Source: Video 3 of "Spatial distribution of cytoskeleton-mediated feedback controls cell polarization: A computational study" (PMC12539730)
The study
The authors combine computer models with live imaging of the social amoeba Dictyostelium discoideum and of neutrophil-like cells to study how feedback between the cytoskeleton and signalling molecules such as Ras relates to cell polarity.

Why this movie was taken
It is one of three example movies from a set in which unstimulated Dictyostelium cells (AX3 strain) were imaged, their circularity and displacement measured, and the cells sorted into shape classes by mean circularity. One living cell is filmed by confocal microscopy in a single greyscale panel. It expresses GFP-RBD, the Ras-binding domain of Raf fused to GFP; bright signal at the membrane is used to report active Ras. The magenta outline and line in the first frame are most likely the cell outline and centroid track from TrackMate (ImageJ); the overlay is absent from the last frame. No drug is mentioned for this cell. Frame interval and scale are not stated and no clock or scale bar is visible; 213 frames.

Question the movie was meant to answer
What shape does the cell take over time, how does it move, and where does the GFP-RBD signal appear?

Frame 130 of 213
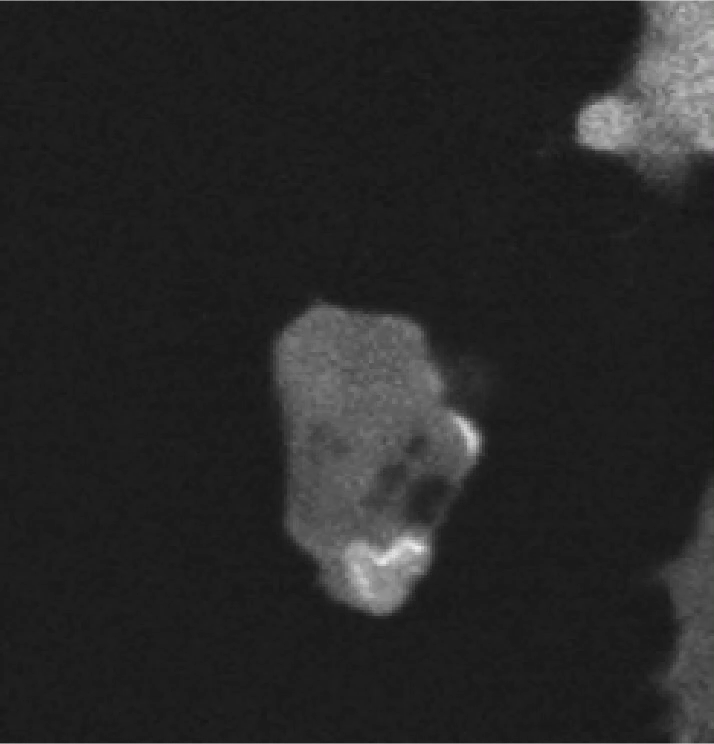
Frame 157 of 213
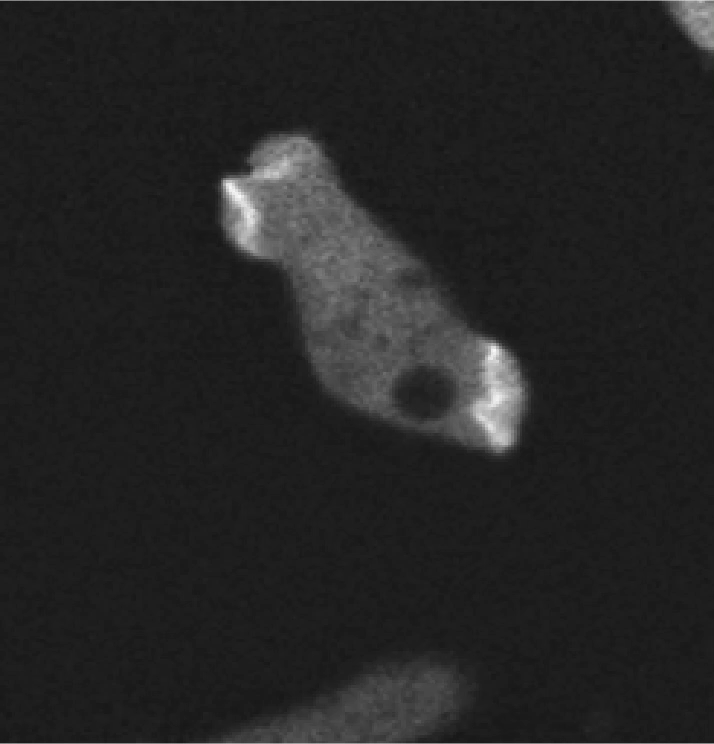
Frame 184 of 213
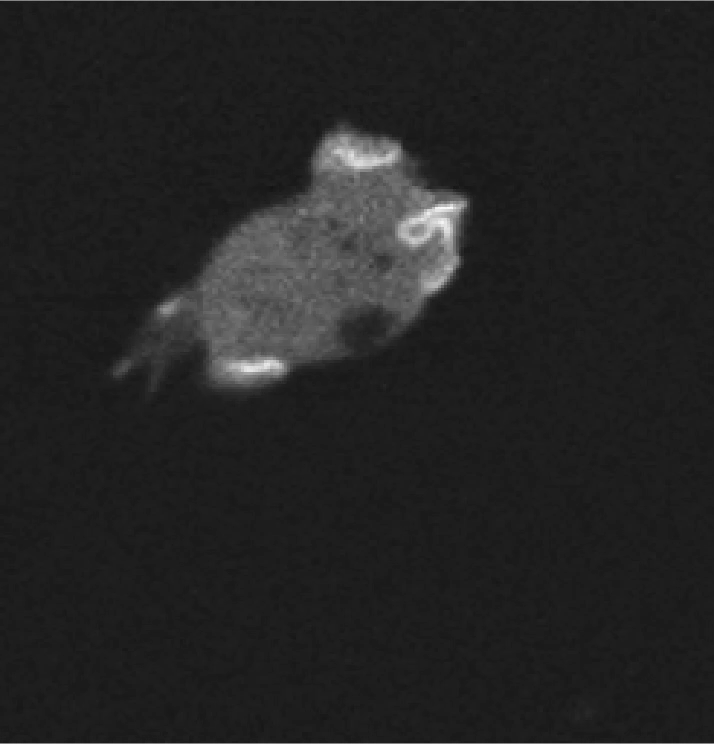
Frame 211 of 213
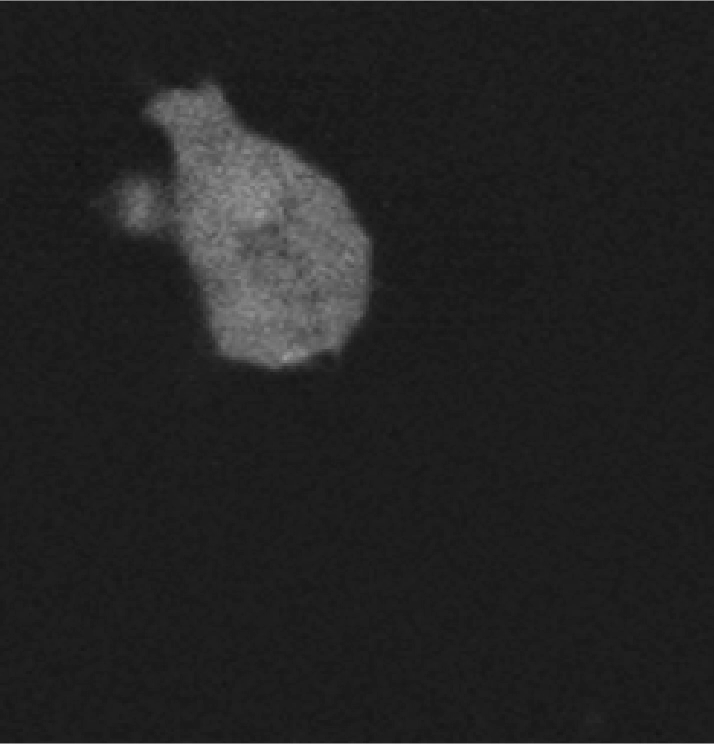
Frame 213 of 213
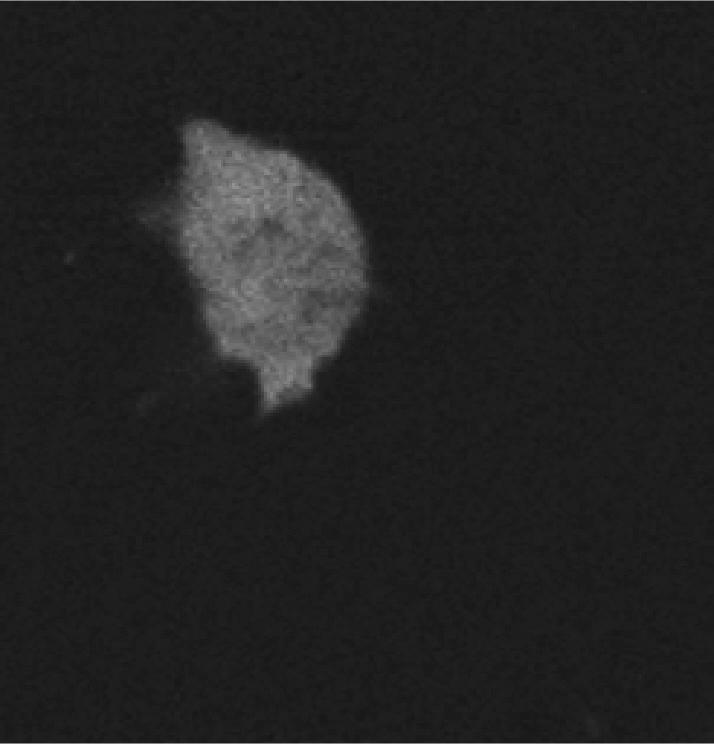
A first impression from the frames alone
Distant Ras sites rise and fall together, suggesting a cell-wide excitability cycle as well as competition. Seen: three separated edges are bright together at 140; both ends of the stretched cell are bright at 157-158 and both weaker at 164; three sites are bright at 182-184, all still present but weaker or more diffuse at 188, and almost none at 194. The notes stress handover and competition, but winner-takes-all competition would make remote sites anticorrelated. Inference: a global variable (membrane tension, a shared inhibitor or refractory state, metabolic or calcium state) may gate the whole cortex, with local competition on top. The near-total lulls would then be the low phase of that cycle.

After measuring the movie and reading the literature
Amoeba Ras patches: joint dimming, synchrony unproven
In an unstimulated amoeba, separate bright Ras spots are often on together and sometimes all fade, but their timing fits independent patches as well as a cell-wide cycle, and only one of three cells measured hinted at real synchrony.

First, what stands against the claim: in the cell the reader named, no test shows synchrony beyond chance, and none has the power to decide. Only 1 of 3 patch-bearing cells, S2, passes a synchrony test, and a null simulated from its own patches was not run.

Active Ras marks where an amoeba pushes out pseudopods or macropinocytic cups. If places compete, one should dim as another brightens; the reader saw distant places brighten and dim together and proposed a cell-wide cycle.

What is seen: the second cell, spliced in at frame 103, has two or more separate active clusters in 74 of 111 frames. Of the three named episodes one is truly synchronous (151-161, both ends on and off within a frame), one is staggered and one partial. Over all five multi-site episodes the count is 2 of 5. Edge lulls occur, but those at 163-167 and 190-195 coincide with a smaller, blurrier profile; those at 117, 148 and 209-213 are in normal focus.

Opposite quadrants correlate at 0.08 (p=0.28), and -0.02 after focus and area correction. Total activity is no more variable than shifted independent patches, which also match an attractive 15-frame rhythm. But simulated clocked bursts are detected in at most 19% of runs, while independent patches give 12% false positives. Strong mutual exclusion is not seen either.

In S2, opposite quadrants correlate at 0.28, and 0.20 after correction, resting on about four bursts. Its variance test fails, and 0.28 is only about 1.6 SD of simulated independent patches. The first S3 cell is borderline. The S1 cell measured has almost no patches. Cytosolic probe falls as edge signal rises, but dividing by cytosol partly builds this in.

The ordinary reading is best: patches with finite lifetimes, several at once, sometimes lapsing together. Published cup domains live 30-130 s; that the internal bright spots here are closing cups is inference from one plane. A weak shared gate is possible, but its cause is untested: tension, calcium and metabolism are unmeasured.

The source paper already reports several simultaneous short patches and models global inhibition. Fig 3 was viewed; S1 Fig, with the kymographs, could not be opened. The nearest opened paper reports whole-cell synchrony after PIP2 reduction. Nothing new is established. Many cells, three dimensions and a tension readout would decide it.

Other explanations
1. Cell-wide gate on top of local competition: about 18%. For: S2 r=0.20-0.28, also 0.24-0.27 with slow cytosol, each correction applied separately; in S2, 3 of about 4 bursts (24-34, 48-56, 82-96) have far-apart sites and 73-79 has one. Against: S3 cell 2 null, cell 1 borderline; S2 fails the variance test at all three thresholds; the quadrant test is too liberal (12% false positives), and S2's r=0.28 is only about 1.6 of the 0.17 SD seen for simulated independent patches (simulated from cell-2 patches). Tension, calcium, metabolism and shared inhibitor are all unmeasured.
2. Focus or cell lifting: about 8% as the main cause, real at 163-167 and 190-197; the S2 lull near 57-63 also falls in an area minimum. Against: other lulls are in normal focus; area correlates with activity best at 0 to 3 frames later.
3. Shared denominator: a contributor, not a full account. A slow denominator lowers r from 0.08 to 0.04 (cell 2) and 0.28 to 0.24 (S2), and gives cell 1 p=0.10-0.14. The negative activity-cytosol correlation (-0.21 to -0.41 at lags 0 to 3) is partly built in by dividing by cytosol, so it is not independent proof of translocation.
4. Strict winner-takes-all: about 4%. Two or more clusters in 74/111, 93/102 and 26/102 frames (3 of the 102 cell-1 frames interpolated), with no clear negative long-range correlation.

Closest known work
Nearest: PMC6413885 (opened): lowering PIP2 synchronises wave triggering and makes a cell a giant oscillator; a low STEN threshold gives synchronous oscillation. Same class of whole-cell synchrony; differs in being perturbed, with unperturbed waves of finite range.
PMC12539730 (source, opened): same cells; several simultaneous short patches; models a global inhibitor; no synchrony test found.
PMC4758609 (opened): actin oscillators weakly coupled in wild type, globally synchronised after acute Gbeta loss, about 13 s period; actin, and described as Ras-independent.
PMC2581918 (opened): unstimulated vegetative and starved cells show elongation, rotation and oscillation of shape, 2.5-3.5 min; shape, not Ras.
PMC6432713 (opened): excitable Ras waves and oscillation; remote-site synchrony not found in passages read.
PMC3127810 (opened): RasGTP patches come and go, excitable model.
PMC7614961 (opened): PIP3 cup domains live 30-130 s.
PMC3310873 (abstract from search only): excitable cortex with global inhibition while a pseudopod is active.
Left as new: nothing established; only a possible weak synchrony of remote Ras sites in unperturbed cells (1 of 3 cells).

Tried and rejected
- 15-16-frame rhythm in cell 2: one AR1 index p=0.005, the other 0.126; shifted patches give an equal spectral peak, p=0.41; long-range lag-0 value is below lag 15. Not claimed.
- Ungapped half-versus-half test: r=0.13, 0.33, 0.49 for cell 2, cell 1, S2, inflated by patches straddling the cut; with gaps 0.07-0.11, 0.15-0.26, 0.22-0.34.
- Variance test as refutation: dropped for lack of power.
- 'Cytosol squared' variant in a check is really a raw-intensity test with drift; ignored.
- High-passed test: cell 2 0.06 (p=0.26), cell 1 0.16 (p=0.21), S2 0.21 (p below 0.01).
- First segmentation script gave no output.
- Thresholds differ by cell (first cell's display saturates) and several were tried without multiple-test correction.
Not run, no calls left: simulated null built from S2's own patches; joint area-plus-cytosol correction in S2; second S1 cell. Not possible here: tension, calcium or 3D readout, many cells.

